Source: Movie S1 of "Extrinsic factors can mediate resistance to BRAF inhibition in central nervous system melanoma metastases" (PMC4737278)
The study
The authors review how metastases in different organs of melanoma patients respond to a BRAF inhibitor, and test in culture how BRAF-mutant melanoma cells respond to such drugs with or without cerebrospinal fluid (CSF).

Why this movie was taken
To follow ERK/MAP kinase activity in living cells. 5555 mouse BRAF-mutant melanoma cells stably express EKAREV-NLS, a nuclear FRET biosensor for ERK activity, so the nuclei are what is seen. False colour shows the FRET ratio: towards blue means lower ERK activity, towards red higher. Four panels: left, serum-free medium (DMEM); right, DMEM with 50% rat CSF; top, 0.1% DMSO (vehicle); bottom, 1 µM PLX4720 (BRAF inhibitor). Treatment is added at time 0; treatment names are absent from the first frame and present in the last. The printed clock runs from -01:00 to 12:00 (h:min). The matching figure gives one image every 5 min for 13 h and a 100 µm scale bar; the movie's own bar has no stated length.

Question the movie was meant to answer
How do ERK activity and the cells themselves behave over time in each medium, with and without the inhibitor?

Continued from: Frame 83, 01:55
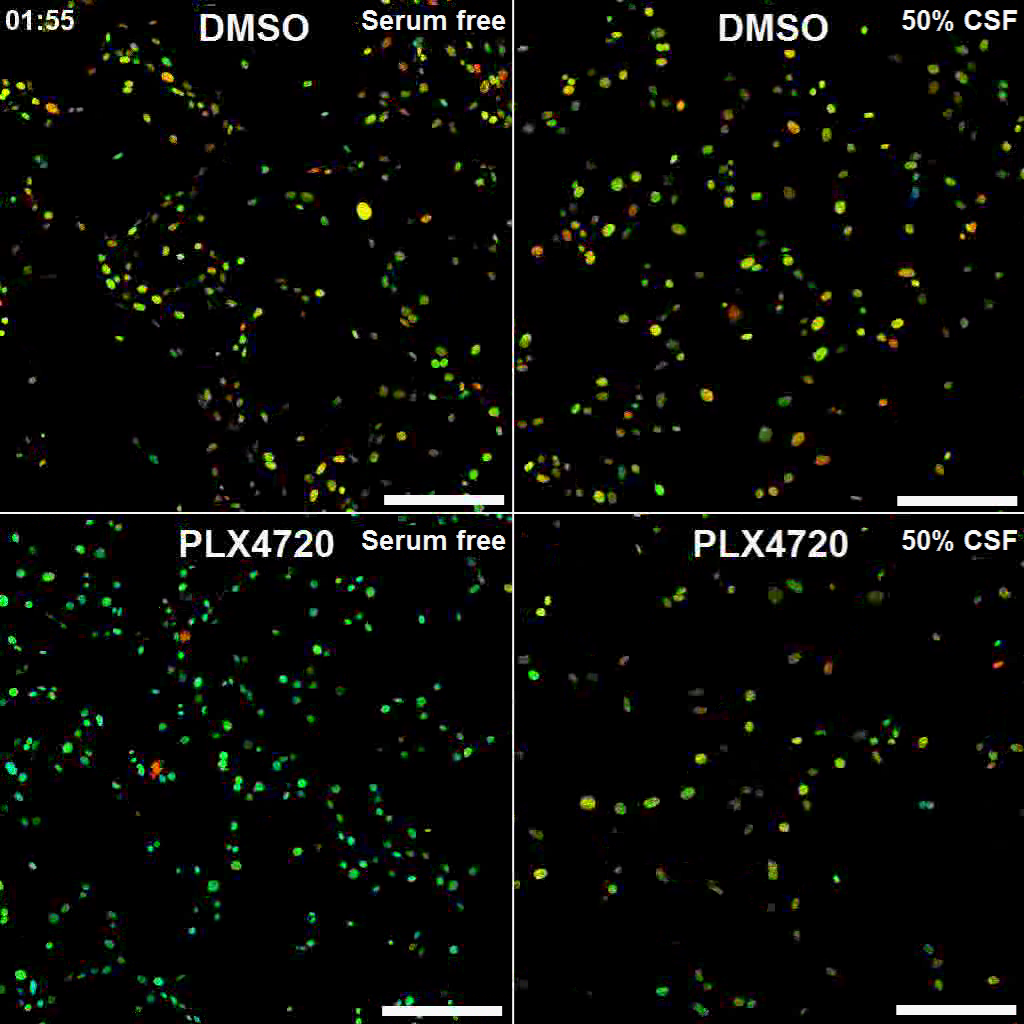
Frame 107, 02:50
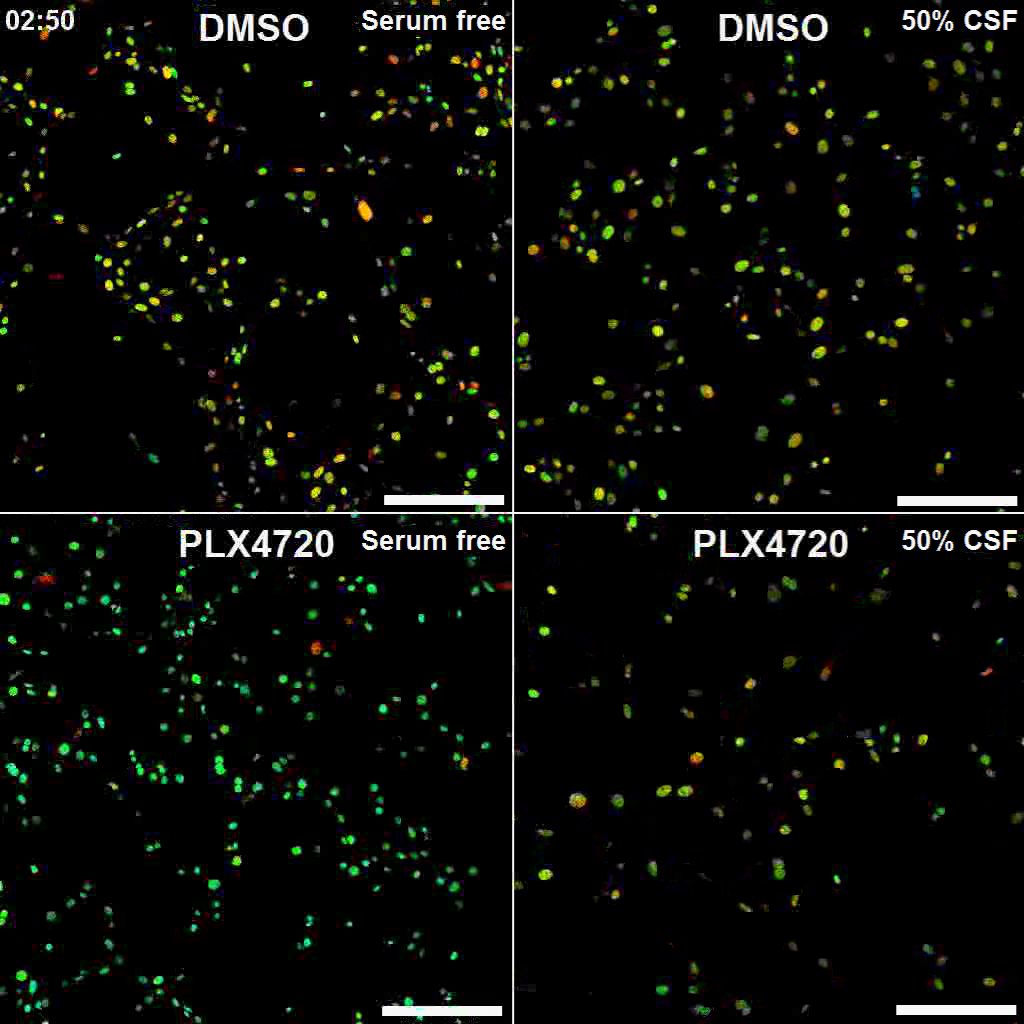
ERK output in the CSF-supported cells has largely levelled off under PLX4720, while the block in serum-free medium holds. The population barely moves between 01:55 and 02:50, and CSF vehicle cells shift just as little, but individuals still climb: the large nucleus and several that were intermediate at 01:55 now read higher. An early plateau suits CSF input through RAS and CRAF being balanced by renewed feedback and phosphatases, though this is a guess. Two neighbouring CSF cells, perhaps sisters, also crawl apart under the inhibitor.

In serum-free inhibitor, the two cells that were high at 01:55 both divide. One turns low by about 02:15 and becomes a pair; the other stays large and high until about 02:25, is low by 02:35, and is two-lobed, then separating, by 02:50. A different, rounded cell turns high at 02:30. These brief bouts are therefore mitoses rather than resistance, and cells committed to division before the block can evidently complete it with ERK off. A serum-free vehicle cell does the same without drug, high until about 02:15 and then low and spread. There is no clear wave of death.

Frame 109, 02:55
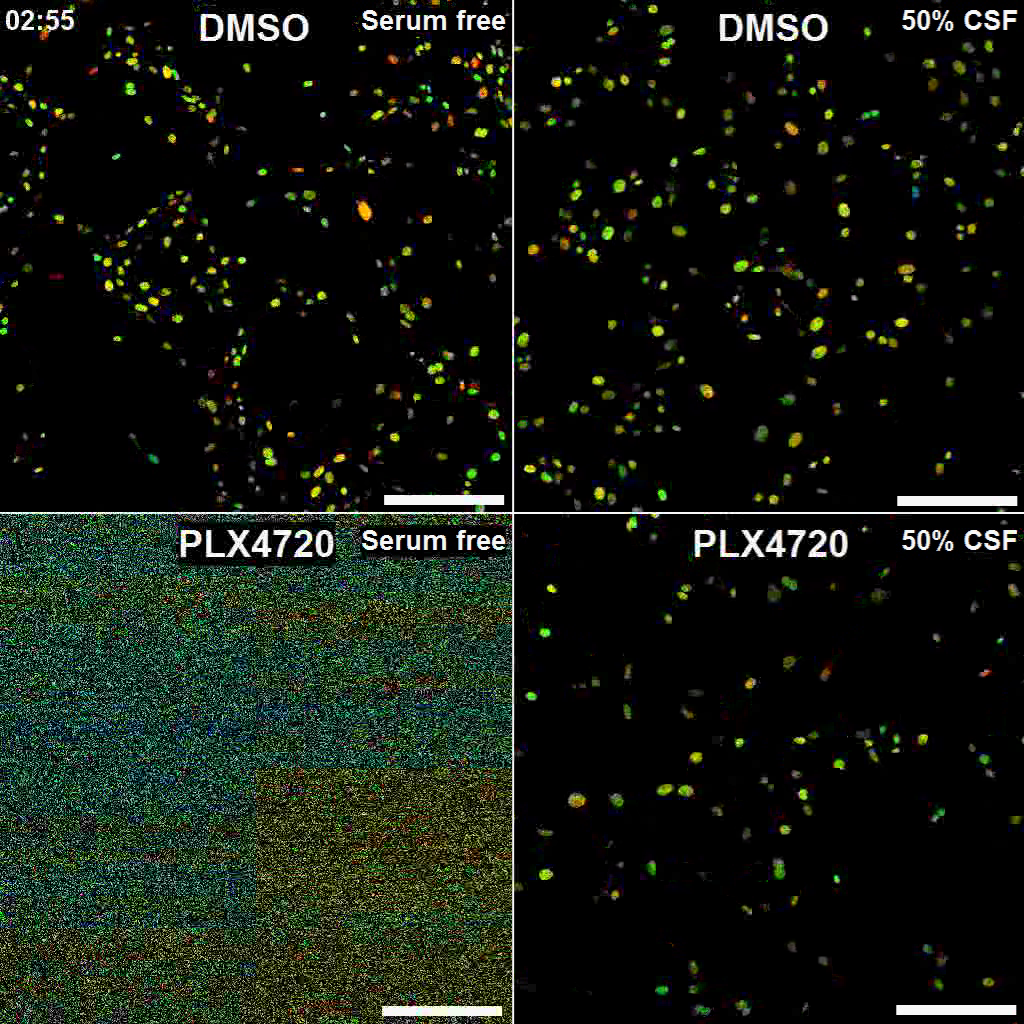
ERK output shows no lasting change in the three populations that can still be read. The inhibited CSF cells keep their partly rebuilt, intermediate-to-high ratios. A few of them, including one that read high at 02:50, ease slightly, which is within frame-to-frame variation and does not show that the rebound is reversing. Both vehicle populations hold, and the large, high serum-free cell is unchanged.

The serum-free cells given PLX4720 cannot be assessed: their whole field loses its image at once, becoming noise without nuclei. Cells could not all die or regain ERK activity this way in five minutes, so this is an acquisition gap like the one at -00:50. Whether the block still holds must wait for the nuclei to return.

In the CSF vehicle field, a cell near the upper edge is leaving mitosis: its single elongated nucleus at 02:50 is now two low lobes side by side. The fall in ratio as the lobes appear fits CDK1 loss and daughter nuclei re-forming.

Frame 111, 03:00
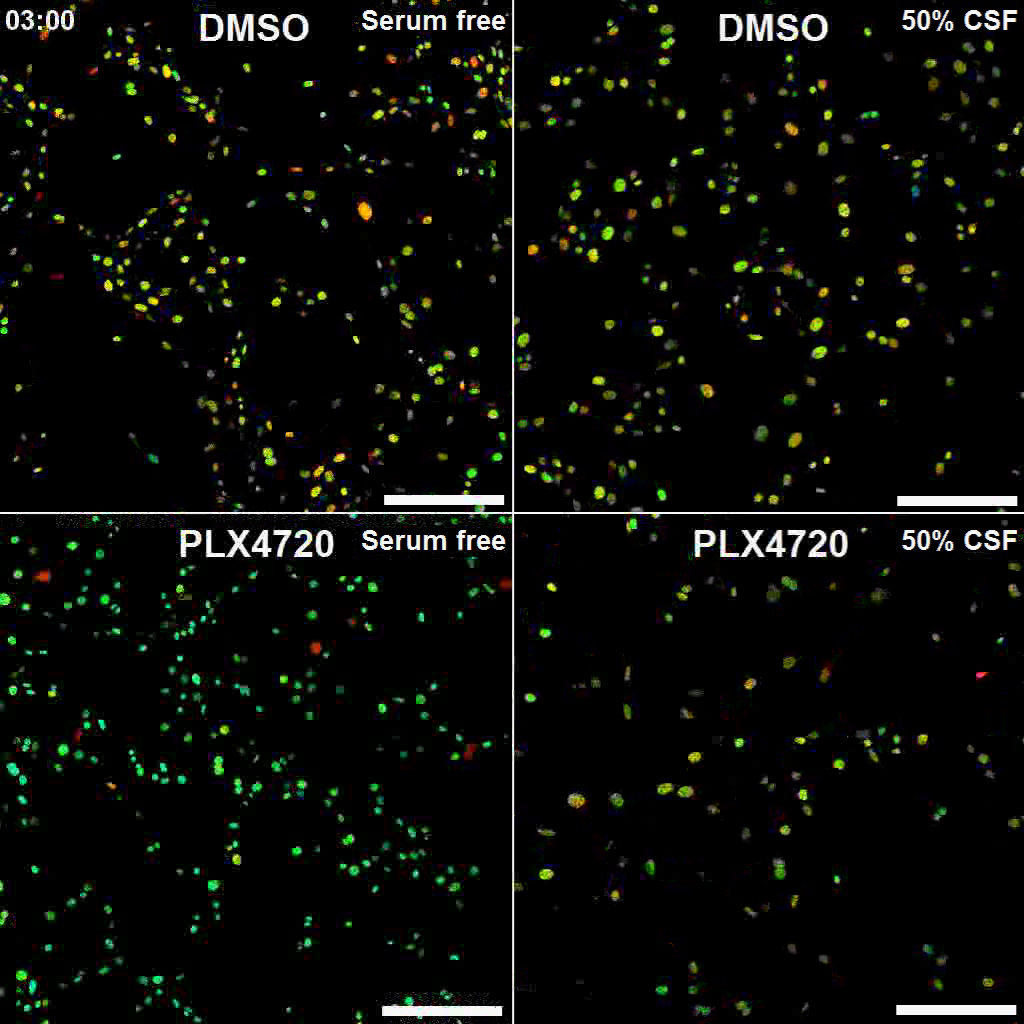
PLX4720 is still holding ERK output near its floor in serum-free medium. When that field returns after its imaging gap, nearly all nuclei read low, with only a few intermediate, so the cells neither escaped the block nor died en masse while out of view. A few cells among them read high, one rounded and already high before the gap, others newly large and diffuse. They are probably in mitosis, with sensor freed from the nucleus and phosphorylated by CDK1, although the image just after a gap is less reliable.

CSF-treated inhibited cells mostly keep their intermediate-to-high ratios, so the partial rebound stands three hours into treatment. One small, irregular cell at the edge of that field is very high, as it has been since about 01:35. That is far longer than the half hour or so for which dividing cells here stay high, so sustained ERK activity or cell stress explains it better than mitosis.

Both vehicle populations hold. The low pair in the CSF vehicle field persists side by side, as expected for new daughters.

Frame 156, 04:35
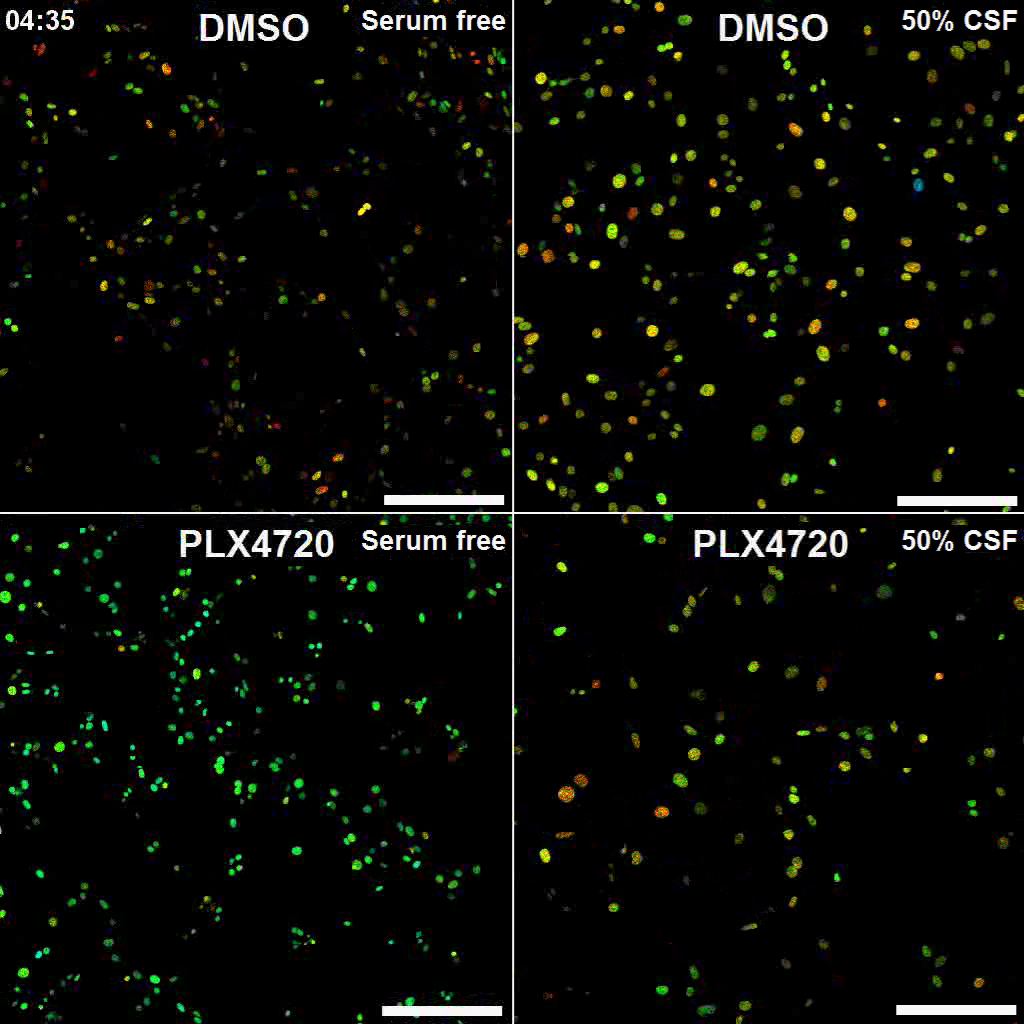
The large, high serum-free vehicle cell divides, showing how the sensor resets through mitosis. It stays high through 03:15, is low and two-lobed by 03:30, and is two nuclei by 03:45, whose ratios climb back by 04:35. The abrupt fall fits CDK1 loss at exit; the slower recovery probably reflects mutant BRAF re-phosphorylating the reporter through MEK and ERK. Its earlier high ratio lasted over four hours, too long for mitosis alone.

Serum-free inhibited cells also keep dividing while ERK is low. The diffuse, high cells of 03:00 stay high for about half an hour, turn low and become small pairs by 04:00, and several others follow by 04:35; their daughters stay low, because BRAF cannot recharge the sensor. Yet fewer nucleus-sized bodies remain, about 160 from about 190 at treatment, and the first granular clusters appear, so cell loss is probably beginning. Other nuclei rise slightly but remain low.

In CSF with PLX4720, ERK output holds. Several large nuclei move from intermediate to high, but the population shifts no more than the vehicle cells. The small, high CSF cell crawls inward without dividing. Serum-free vehicle nuclei dim together, probably from focus, not cell loss.

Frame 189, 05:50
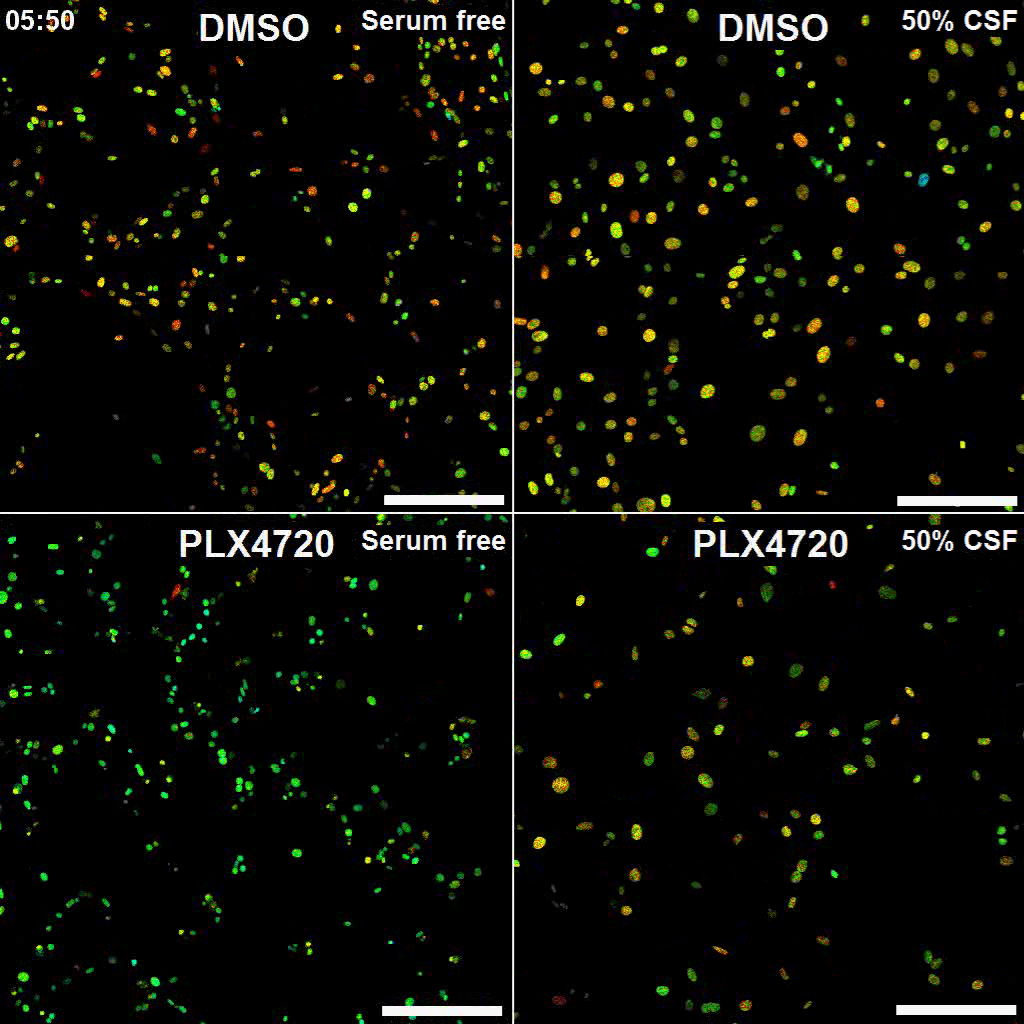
CSF-supported cells keep signalling under PLX4720 on a plateau. Some nuclei are still high, while the large one and a neighbour ease slightly toward intermediate. Renewed feedback could cap ERK output, though this is only a guess. Several of these cells also crawl and shift their nuclei.

Most serum-free inhibited nuclei stay low, though a minority now read intermediate. At least two more cells divide there between 05:00 and 05:50, each high and diffuse, then low, then a pair. At the same time granular clusters and small bodies multiply, some beside a persistent irregular high cell, and nucleus-sized bodies fall to about 145. Apoptotic fragmentation is the likely reason, with detachment possible; loss is gradual and cell by cell.

Without drug, two CSF cells divide. One spreads high-reading sensor from 04:50, turns low in two parts at 05:15, and is two nuclei, one of them irregular, by 05:40. The other is high from 05:00 to 05:30, low and two-lobed by 05:40, and still spread at 05:50. High CDK1 activity for about half an hour, lost at exit, fits this order. Serum-free vehicle nuclei recover their signal together, confirming that their dimming was not cell loss.

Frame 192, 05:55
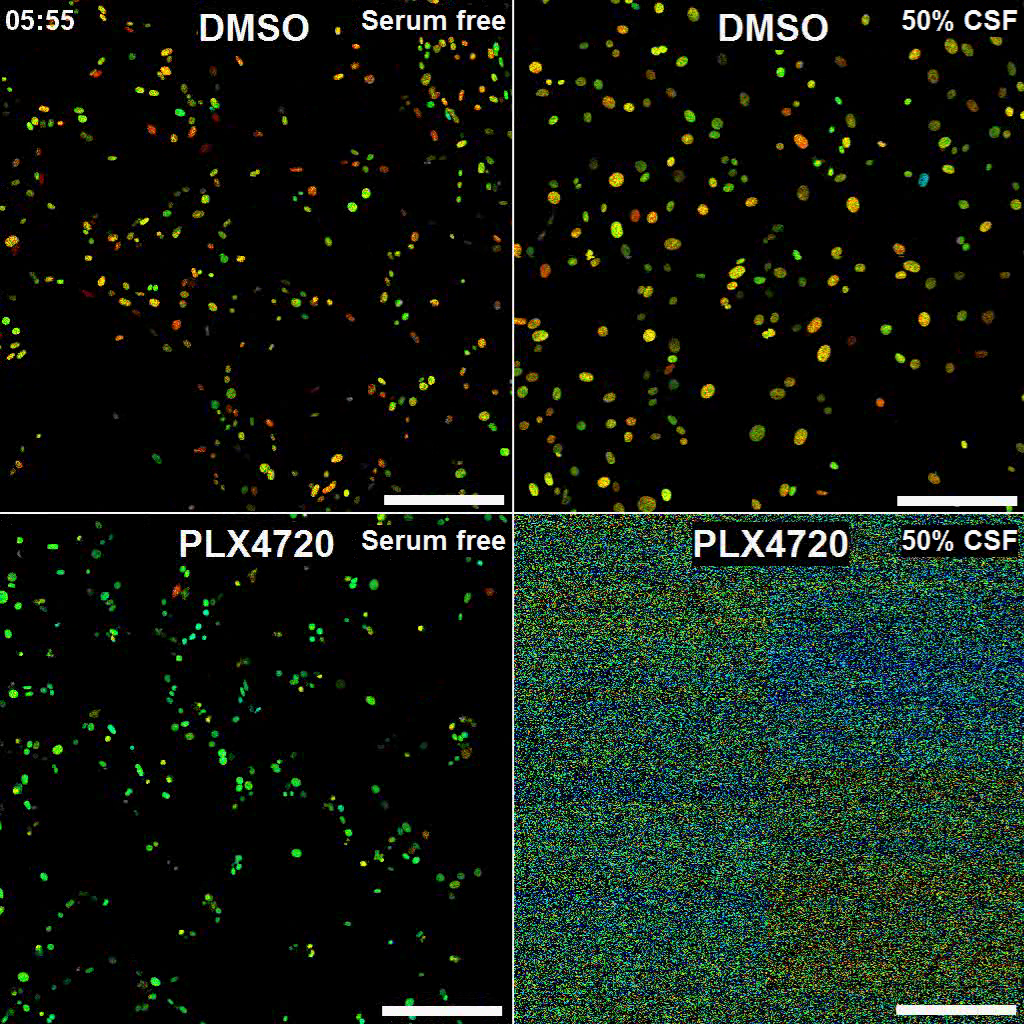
ERK output holds steady in the three populations that can still be read. Serum-free cells under PLX4720 stay near their floor almost six hours after treatment. The irregular, high-reading cell among them persists, and at twenty minutes it is still too early to tell mitosis from death. Both vehicle populations keep their mixed intermediate-to-high ratios, and the very low CSF cell is unchanged.

In the CSF vehicle field, the sensor that was spread through an angular outline has largely withdrawn into two compact bodies a short distance apart. This fits daughter nuclei re-forming and importing the NLS-tagged sensor, and it supports mitotic exit for that cell. The earlier cell's daughters also remain, one of them irregular, with ratios already back near those of their neighbours, which dying fragments would be unlikely to manage.

The CSF cells given PLX4720 cannot be assessed, because their whole field becomes noise at once, as in the earlier acquisition gaps. This is neither ERK loss nor death, and whether the rebound has plateaued must wait for the nuclei to return.

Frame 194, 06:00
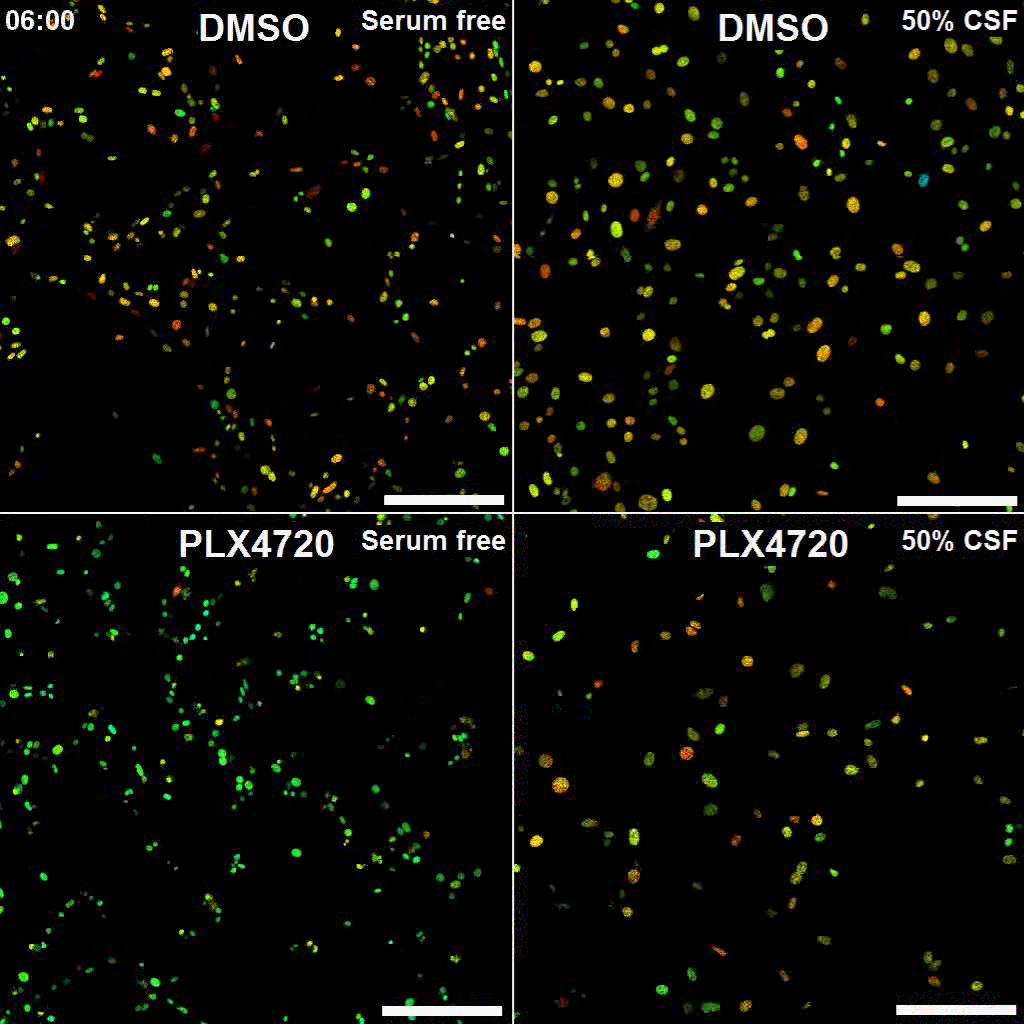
CSF-supported cells still sustain ERK output under PLX4720 six hours into treatment. When their field returns, most nuclei read intermediate to high, with only some low, so the partial rebound survived the gap without mass cell loss. This fits a plateau, although fine changes in ratio are unsafe to read in the first image after a gap. Serum-free inhibited cells remain low, so the contrast between media persists.

Among vehicle cells, a few are probably entering mitosis. One serum-free nucleus and one or two in CSF, compact five minutes ago, now show dimmer, higher-reading sensor spread over a larger or angular area. Nuclear envelope breakdown would release the sensor, while CDK1, perhaps with ERK, keeps it phosphorylated. If so, spread, high sensor marks entry and spread, low sensor marks exit. Envelope rupture or death remains possible until daughters appear. The very low CSF cell and the irregular serum-free inhibited cell are unchanged.

